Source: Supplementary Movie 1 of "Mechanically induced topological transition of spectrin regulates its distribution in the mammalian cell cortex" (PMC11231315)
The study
The authors use light microscopy, drug treatments, a tension sensor and computer modelling to ask how the membrane-associated protein spectrin is arranged beneath the plasma membrane of mouse embryonic fibroblasts (MEFs), and how actin and myosin affect this arrangement.

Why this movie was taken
It follows spectrin and actin together in living MEFs, as a complement to images of fixed cells. Cells transiently express GFP-βII-spectrin (green) and RFP-actin (magenta); no drug treatment is mentioned for this movie. The opening view shows both colours merged, by TIRF (left; only the zone next to the glass) and by epifluorescence (EPI, right; deeper cell included). The closing view shows βII-spectrin (top left) and actin (top right) separately, with a "P0.95 mask" below each: outlines of the brightest 5% of the signal. Scale bar 20 µm. The printed clock is in minutes, 0 at the first frame and 270 at the last; whether it restarts between the views is unsure.

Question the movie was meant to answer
How are spectrin and actin distributed relative to each other, and how do their bright regions behave over time?

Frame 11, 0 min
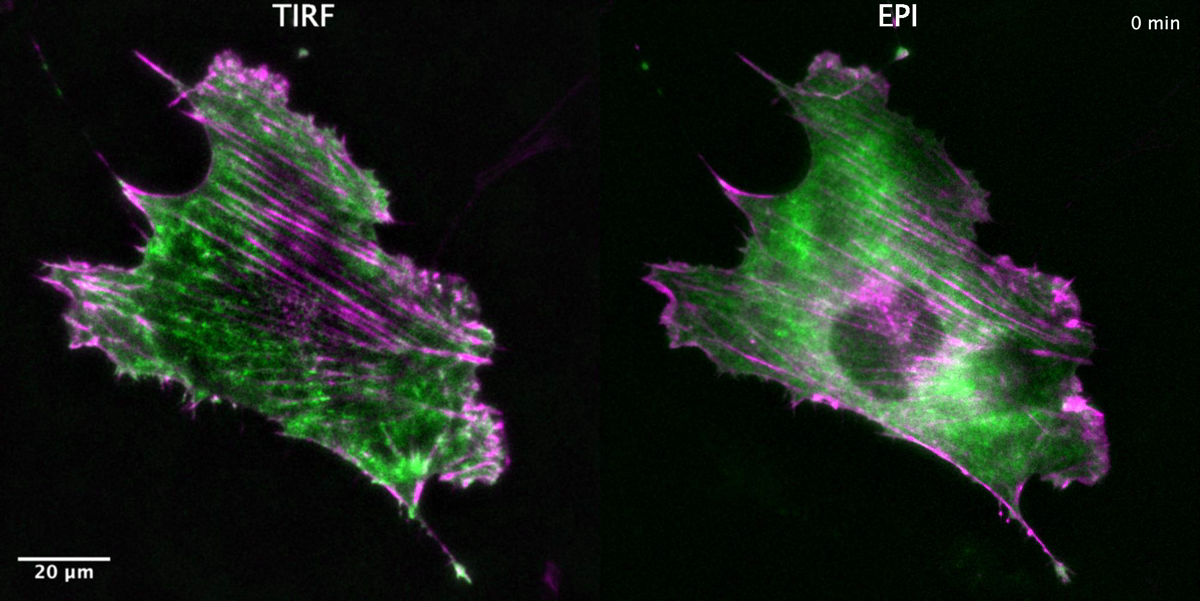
This fibroblast supports its plasma membrane with two linked networks. βII-spectrin pairs with αII-spectrin into long, flexible tetramers that, in other work, cross-link short actin filaments and bind the membrane directly or through ankyrin. Myosin II pulls on the thicker actin bundles, the stress fibres, which are anchored at adhesions, while branched actin assembly pushes out the edge. The experiment asks whether spectrin follows actin or occupies its own territories, and how both rearrange as the cell remodels.

At the start the cell is well spread and apparently under tension. Parallel actin stress fibres cross its body, and a smooth, actin-lined concave edge spans two pointed attachments, as expected of a contractile arc between adhesions. Small ruffle-like lobes at several margins suggest no single dominant front. A thin tail remains attached at one end, and a beaded thread carrying both proteins already drapes over the opposite lobe, above the glass.

Near the glass, βII-spectrin forms patches and short streaks. It is dense at the base of the tail and dim across the central region crossed by long bundles, yet not excluded from them: where actin rises about threefold along a bundle, spectrin is still roughly 1.2 times the flanking signal. Endogenous staining in MEFs shows fibres devoid of βII-spectrin (PMC7547731), so closer glass contact or excess tagged protein may fill the gap here. Epifluorescence adds a brighter spectrin signal around the nucleus, which excludes it; thickness and a cytosolic pool probably contribute.

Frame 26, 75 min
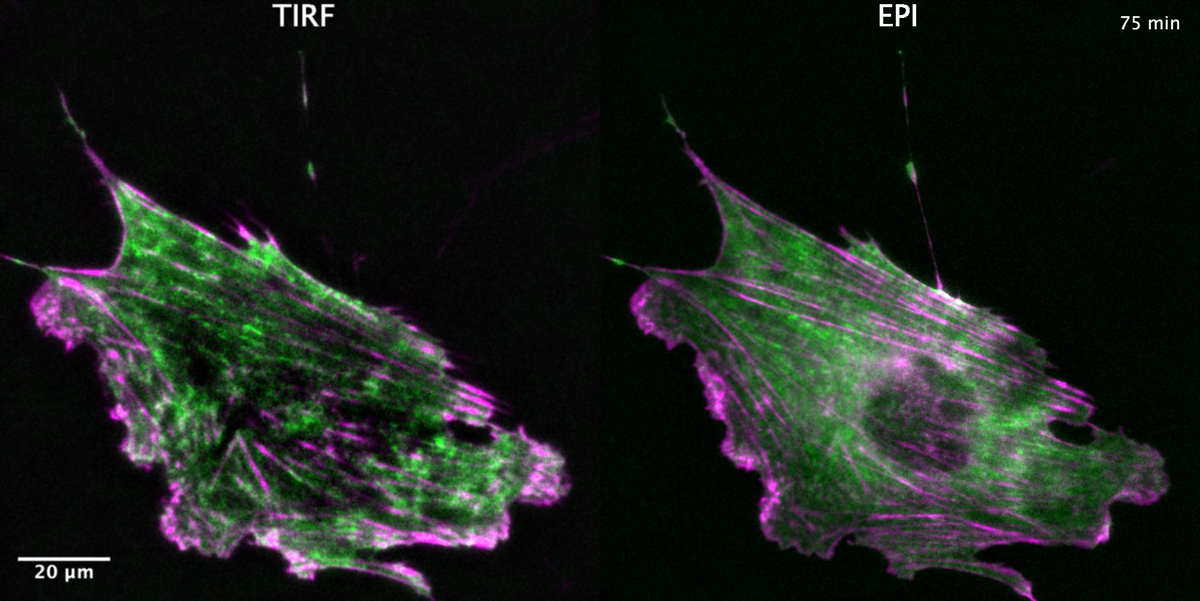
The fibroblast has repolarised: it now protrudes mainly from the long margin that was smooth at the start, and withdraws the opposite side. An actin-rich lamella bursts past that margin's actin bundle, advancing about 8 µm in 5 min and 16 µm in 10 min, while the bundle briefly remains as an internal cable. Ruffling lobes later occupy most of this side, probably driven by branched actin assembly. The tail retracts by about 30 min. The opposite lobe narrows to a spike by 25 min and collapses, and the nucleus shifts roughly 15–20 µm toward the new front. Myosin contraction and adhesion release probably power this withdrawal. The beaded thread left there was attached to this side from the start, and becomes exposed as the lobe retreats.

Actin leads at the new rims, but spectrin is not slow to enter this lamella: within 5–10 min its βII-spectrin already matches the average of the cell body, with actin about 1.5 times the body's. βII-spectrin is prominent in the collapsing spike, and both proteins overlap where the thread joins the margin at 75 min, perhaps because retracting cortex is compacted there. The dense territory near the former tail base persists and extends behind the neighbouring protruding lobe, so dense spectrin is not confined to the withdrawing side.

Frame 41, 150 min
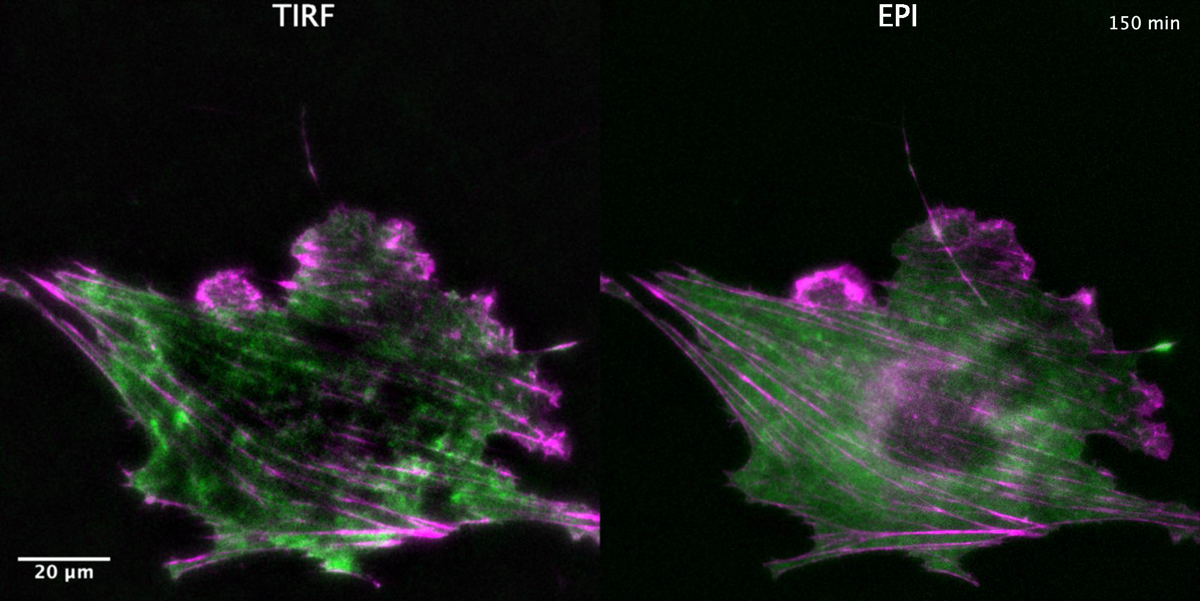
The fibroblast reverses its polarity, so the front set up by 75 min proves temporary. That side's ruffling lobes shrink or pull back, leaving a more concave margin lined by stress fibres, while the opposite, previously withdrawing side becomes active. Ruffles appear there by 130 min, and a broad lamella advances about 14 µm by 135 min, 19 µm by 140 min and 23 µm by 150 min, spreading across the old beaded thread. A neighbouring arm meanwhile thins within 15 min to a thread with a βII-spectrin-rich bead. Local Rac–Arp2/3 activation could drive the burst and myosin the withdrawal, but neither is imaged.

This lamella shows actin leading spectrin. At 135–140 min it is filled with bright actin foci, about 1.6–1.7 times the body's actin, while weak βII-spectrin reaches only about 0.6 times the body's level. By 150 min actin is concentrated mainly in rim ruffles, having eased to about 1.4, and spectrin has risen to about 0.85. Some early spectrin could be cytosolic.

Actin clusters also flare beneath the cell near the nucleus at 115–120 min and fade within about 10 min. Several carry a smaller rise in βII-spectrin, so transient assembly or closer contact with the glass is possible.

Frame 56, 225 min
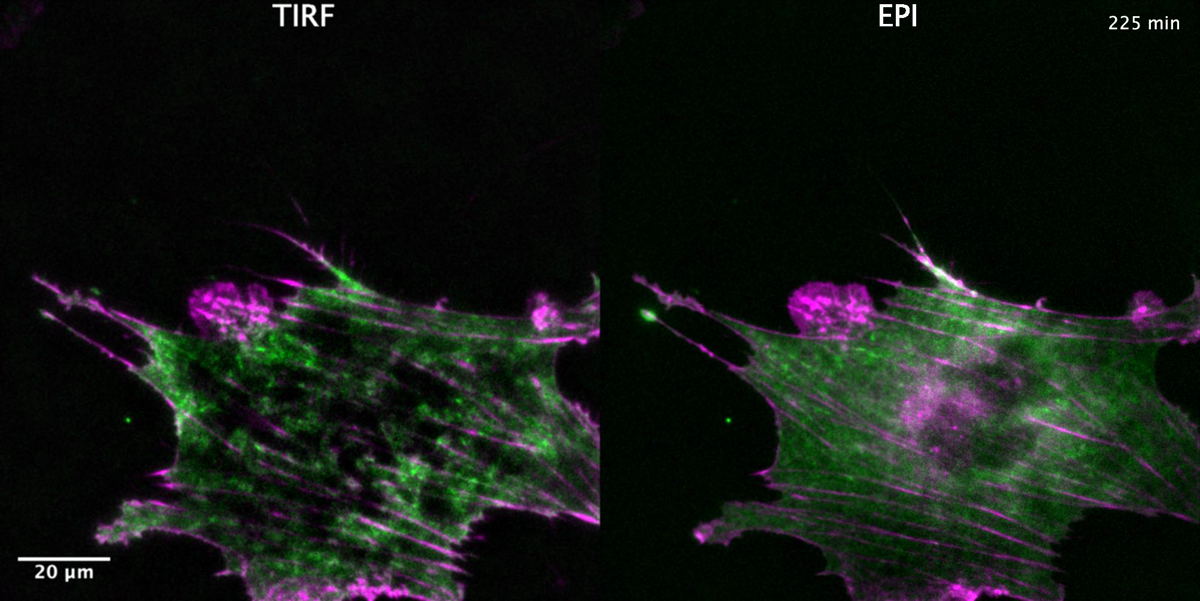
The fibroblast keeps cycling through protrusion, consolidation and collapse without settling on a front, so the polarity reversal noted at 150 min was also temporary. By 160 min the small ruffling lobe and the new lamella have merged into a broad protrusion rich in actin foci. By 175 min stress fibres cross it and its βII-spectrin has risen to slightly above the body average, extending the actin-first order. The neighbouring long tail meanwhile withdraws to a thread with a spectrin-rich bead, and the opposite margin ruffles.

After 185 min the lamella narrows. A last curled lobe grows from its corner at 190–195 min, then collapses by 205 min. By 225 min a spike remains with βII-spectrin concentrated at its base, where the old beaded thread also joins, beside a margin spanned by actin bundles; contraction and adhesion loss probably drive this. A fresh lobe nearby has about three times the body's actin, with βII-spectrin about 0.8 of the body level, restarting the sequence.

Actin clusters also flare near the nucleus, peak at 200 min and largely fade within 5–10 min. βII-spectrin rises two- to threefold in the clearest clusters, less than actin, and falls again more slowly. Their presence in TIRF places them near the ventral membrane; podosome-like or endocytic assembly is possible, and brief approach of the membrane to the glass could brighten both proteins.

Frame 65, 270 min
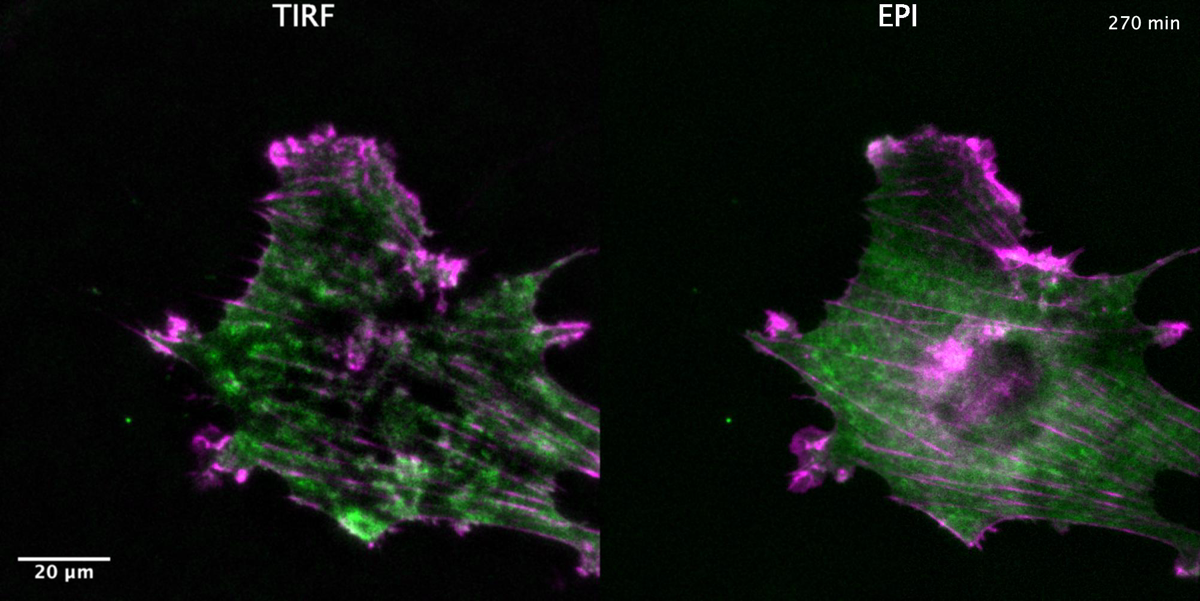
The fibroblast turns the fresh actin lobe into a new dominant protrusion, extending nearly 30 µm beyond its former margin within 45 min. The lobe widens by 240 min and is packed with actin foci at 250 min. By 270 min actin is concentrated at its tip and flank, while moderate βII-spectrin, about 0.8–0.9 of the body level, fills the interior among thin actin bundles. Actin therefore remains the stronger marker of protrusion, with spectrin present but not enriched.

A rival lamella on the same side peaks near 240 min, then narrows into an arm, perhaps through competition for actin regulators or membrane tension. The opposite margin withdraws and smooths. βII-spectrin is already dense there by 235 min and forms a compact corner patch by 255 min. That patch is about four times brighter than nearby cortex in TIRF but only 1.3–1.5 times in epifluorescence, so close contact with the glass probably adds to any compaction of retracting cortex.

At 250–255 min, a curved actin front extends inward from the lamella's base, then disperses by 260 min; it may be a ventral actin wave, and it carries a faint matching arc of βII-spectrin. Actin clusters beside the nucleus brighten again by 265–270 min, so these flares recur.

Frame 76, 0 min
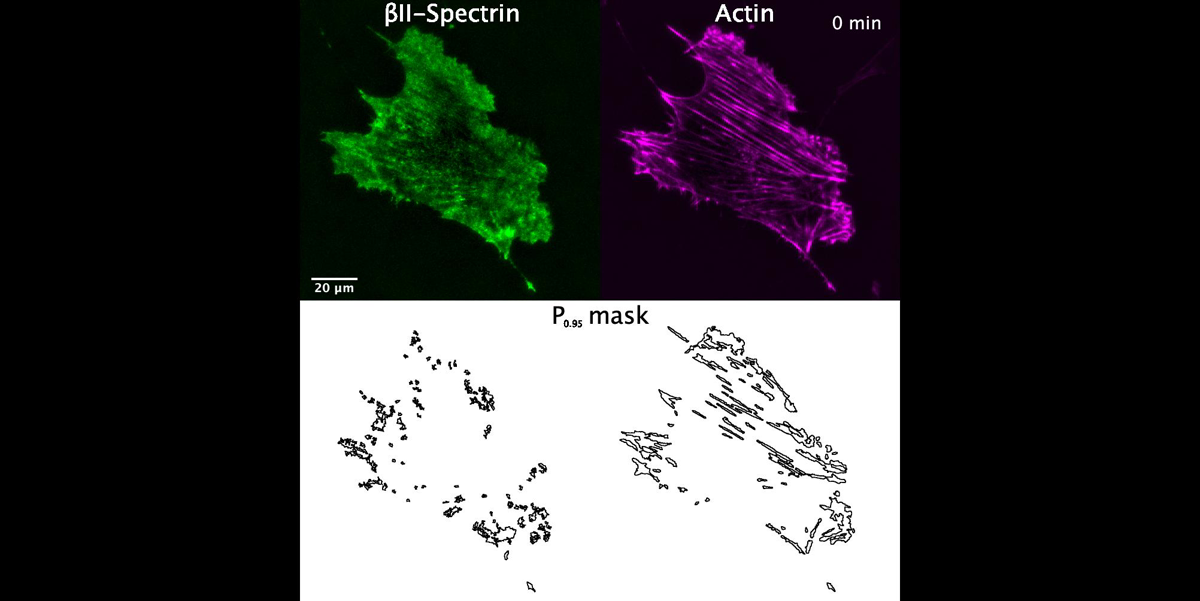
The clock restarts at 0 min, and the cell's outline, concave margin and attached tail match the opening state, so this is apparently the same fibroblast with its proteins shown separately, not a return to its earlier shape.

The two networks differ in architecture. Myosin-bearing stress fibres probably gather actin into long, aligned bundles, so actin's brightest 5% forms slender parallel outlines across the cell body, plus larger patches at the marginal lobes. The brightest βII-spectrin instead forms small, irregular clusters, mostly near the periphery and tail base. It nearly vanishes from the mask in the central body, where unmasked spectrin persists as fine puncta and streaks running with the bundles, slightly brighter on them than beside them.

The segregation is thus partial: the brightest regions mostly differ, yet about 14% of the brightest twentieth is shared, nearly three times the 5% expected by chance. Both masks mark the pointed lateral margin, the lobe beside the tail and the tail's tip. Because each mask ranks intensity within one channel, unmarked cortex is not spectrin-free. Spectrin clusters also stand out far more in TIRF, at just over twice their surroundings, than in epifluorescence, where the same places barely rise, so closeness to the glass or uneven illumination probably contributes.

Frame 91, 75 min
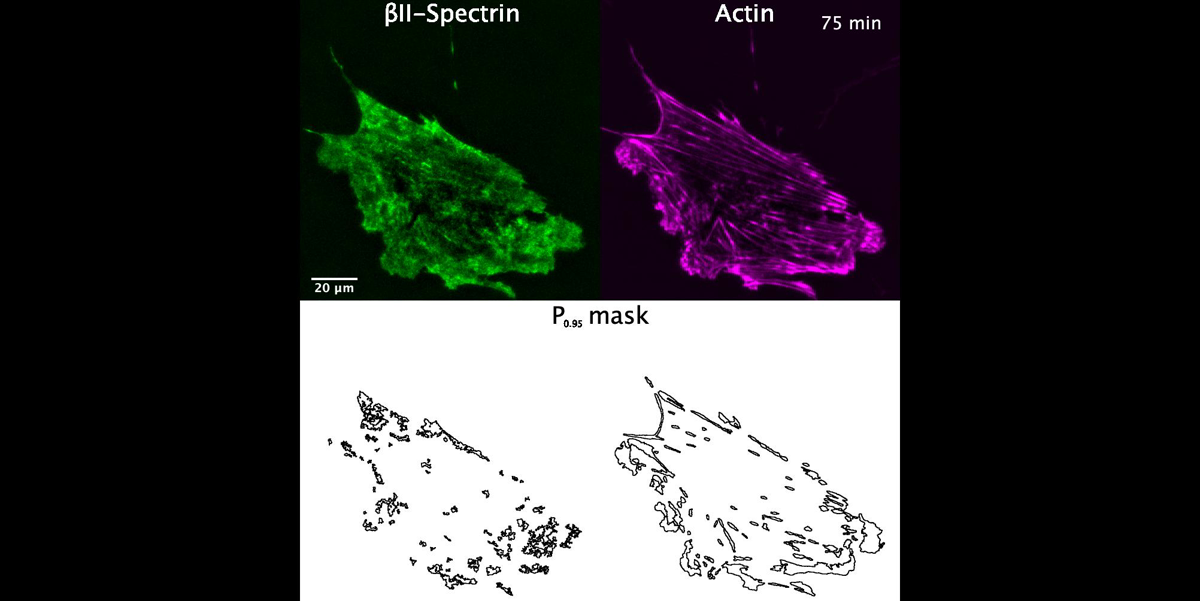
The same fibroblast replays its first repolarisation, and the separated channels show the bright regions of both networks relocating as the cell turns. On the withdrawing side, spectrin clusters gather around the narrowing spike by 25 min and at its base by 50 min, then lie as a strip along the withdrawn margin and in the corner beside the retraction threads at 75 min. Compaction of spectrin-bearing membrane could explain this, as could recruitment or closer contact with the glass. In spreading MEFs, spectrin enrichment at retracting edges persists under blebbistatin (PMC7547731), so myosin need not drive it.

The withdrawing side has no monopoly, however: an equally extensive field of dense spectrin spreads from the former tail base behind the protruding lobes, and contains the largest cluster at 75 min. Across this interval spectrin is only slightly brighter at retracting than at advancing edges.

Actin's brightest 5% shifts from long outlines over the central stress fibres toward ruffling rims and the concave arc, while the central fibres persist. Its mask therefore probably reports stronger peripheral assembly more than fibre loss. In the advancing lobe at the end of the stress fibres, actin marks the rim and spectrin the interior. A fan of actin bundles built by 50 min lies near a spectrin-poor slit by 75 min; exclusion or local lifting from the glass could cause it.

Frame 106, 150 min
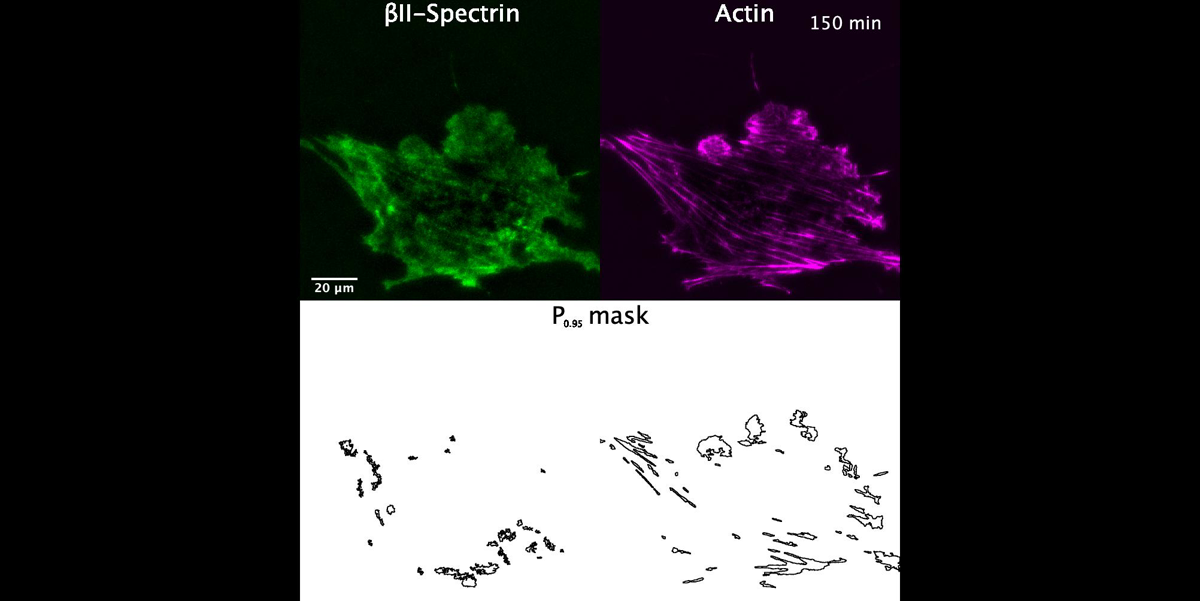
The fibroblast reverses its polarity in these separated channels too, and its densest spectrin now favours withdrawing edges more clearly than before. The cluster in the previously withdrawn corner shrinks by 115 min and largely leaves the mask by 150 min, as that side builds new lamellae. Spectrin-rich outlines follow the concave lateral margin and the newly withdrawing side; at 125 min they also trace the arm that thins to a thread by 135 min. Near the glass, spectrin averages about 1.4 times the cell mean at retracting edges and 1.1 at advancing ones. Reversible compaction fits, but recruitment or glass contact remains possible.

Part of the mask's shrinkage is not relocation. Between 75 and 150 min the masked spectrin area falls from about 18% to 6% of the cell while mean spectrin signal drops by about a quarter, and the last images are softer, so fading probably removes clusters too. Other dense spectrin in the opposite half of the cell hardly moves.

Actin ranks highest in the ruffling lobes, probably through branched assembly, and in bundles fanning into the lateral arm, where contraction may sustain the concave edge. Weak βII-spectrin is visible in the new lamella by 135 min and fills it by 150 min, below the mask threshold, so actin dominates first.

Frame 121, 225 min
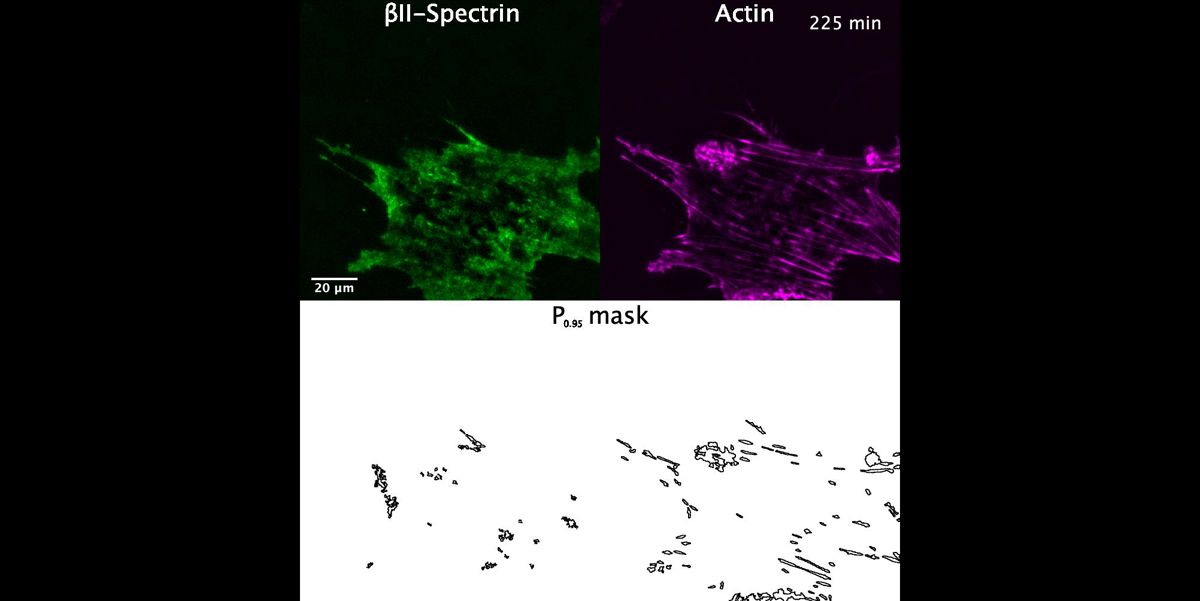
The fibroblast builds, consolidates and dismantles its broad lamella, and each network ranks highest at a different stage. At 165 min actin's brightest 5% lines the ruffling rim. By 175–185 min it also outlines stress fibres crossing the lamella, so the assembly is probably being converted into contractile, adhesion-anchored bundles. βII-spectrin fills this spread lamella evenly but mostly stays below its mask threshold.

As the lamella narrows after 185 min, spectrin clusters appear within it by 200 min, then gather at the base of its spike at 215 min and along the spike at 225 min. Another strip thickens along the concave margin beside the withdrawing arm. The opposite margin gives the same sequence faster: a lobe ruffles with actin at 185 min, is densely spectrin-rich by 195 min as its ruffling subsides, and has partly pulled back by 200 min. Enrichment can thus begin as protrusion stops, which weakens a purely compaction-based account; recruitment remains possible.

The perinuclear actin clusters of 200 min enter actin's mask, and the clearest also gain βII-spectrin two- to threefold while mostly remaining below spectrin's threshold. One dense spectrin spot beneath the cell interior barely shifts while the margins come and go, and actin is bright there too, so persistent close contact or uneven illumination may hold it in the mask.

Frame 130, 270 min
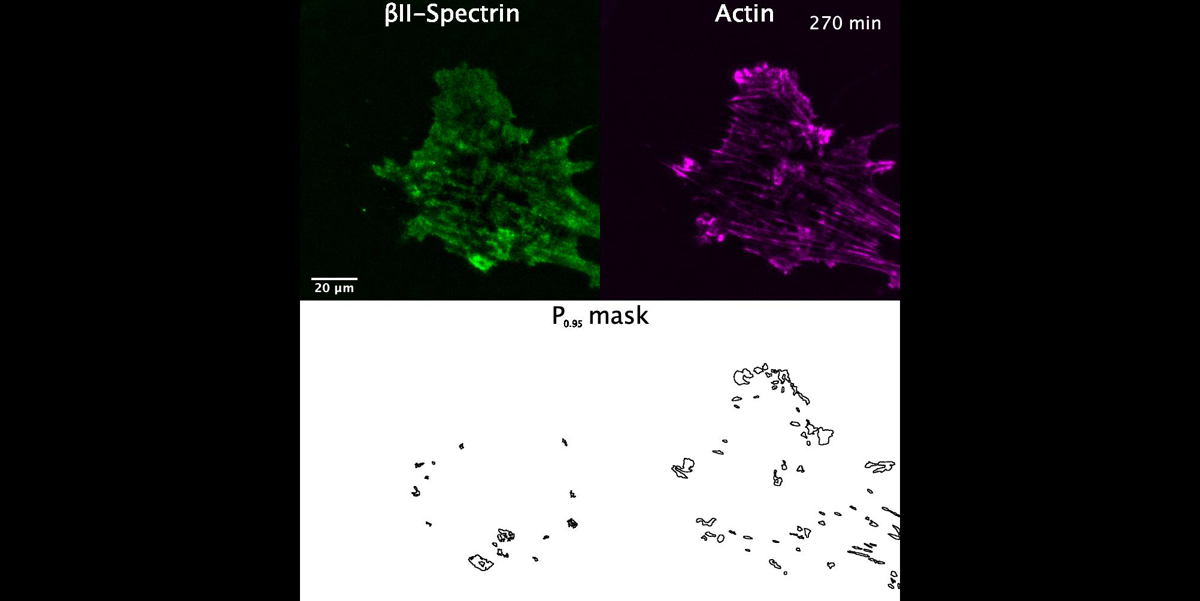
The fibroblast commits its strongest actin assembly to the new protrusion while its densest spectrin collects on the opposite, withdrawing margin. Actin's brightest 5% follows the lobe's rim from 235 min to its advanced tip and flank at 270 min, probably reporting branched assembly. βII-spectrin fills the lobe throughout but stays below its own mask there. Near the glass, spectrin averages about 1.4 times the cell mean at retracting edges and 1.1 at advancing ones, against about 1.2 and 2.4 for actin.

The spectrin strip on the concave lateral margin shrinks within 10 min as that edge straightens, and the spike's cluster disappears as the spike is lost. Spectrin clusters line the opposite margin by 235 min and condense into a compact corner patch as that edge moves inward. The smaller cluster behind it did not arrive with the edge: it has stayed at one place on the glass throughout, in both proteins, so it reports stable contact or uneven illumination. The corner patch is much less conspicuous in epifluorescence, so glass contact probably strengthens it; compaction or recruitment could add to it. Masked spectrin is now only about 3% of the cell, partly because the signal has faded by about a third.

The inward actin front at 255 min carries only a faint, unmasked spectrin arc. By 270 min small actin-rich ruffles appear at the lateral margin, so polarity may still be unsettled.

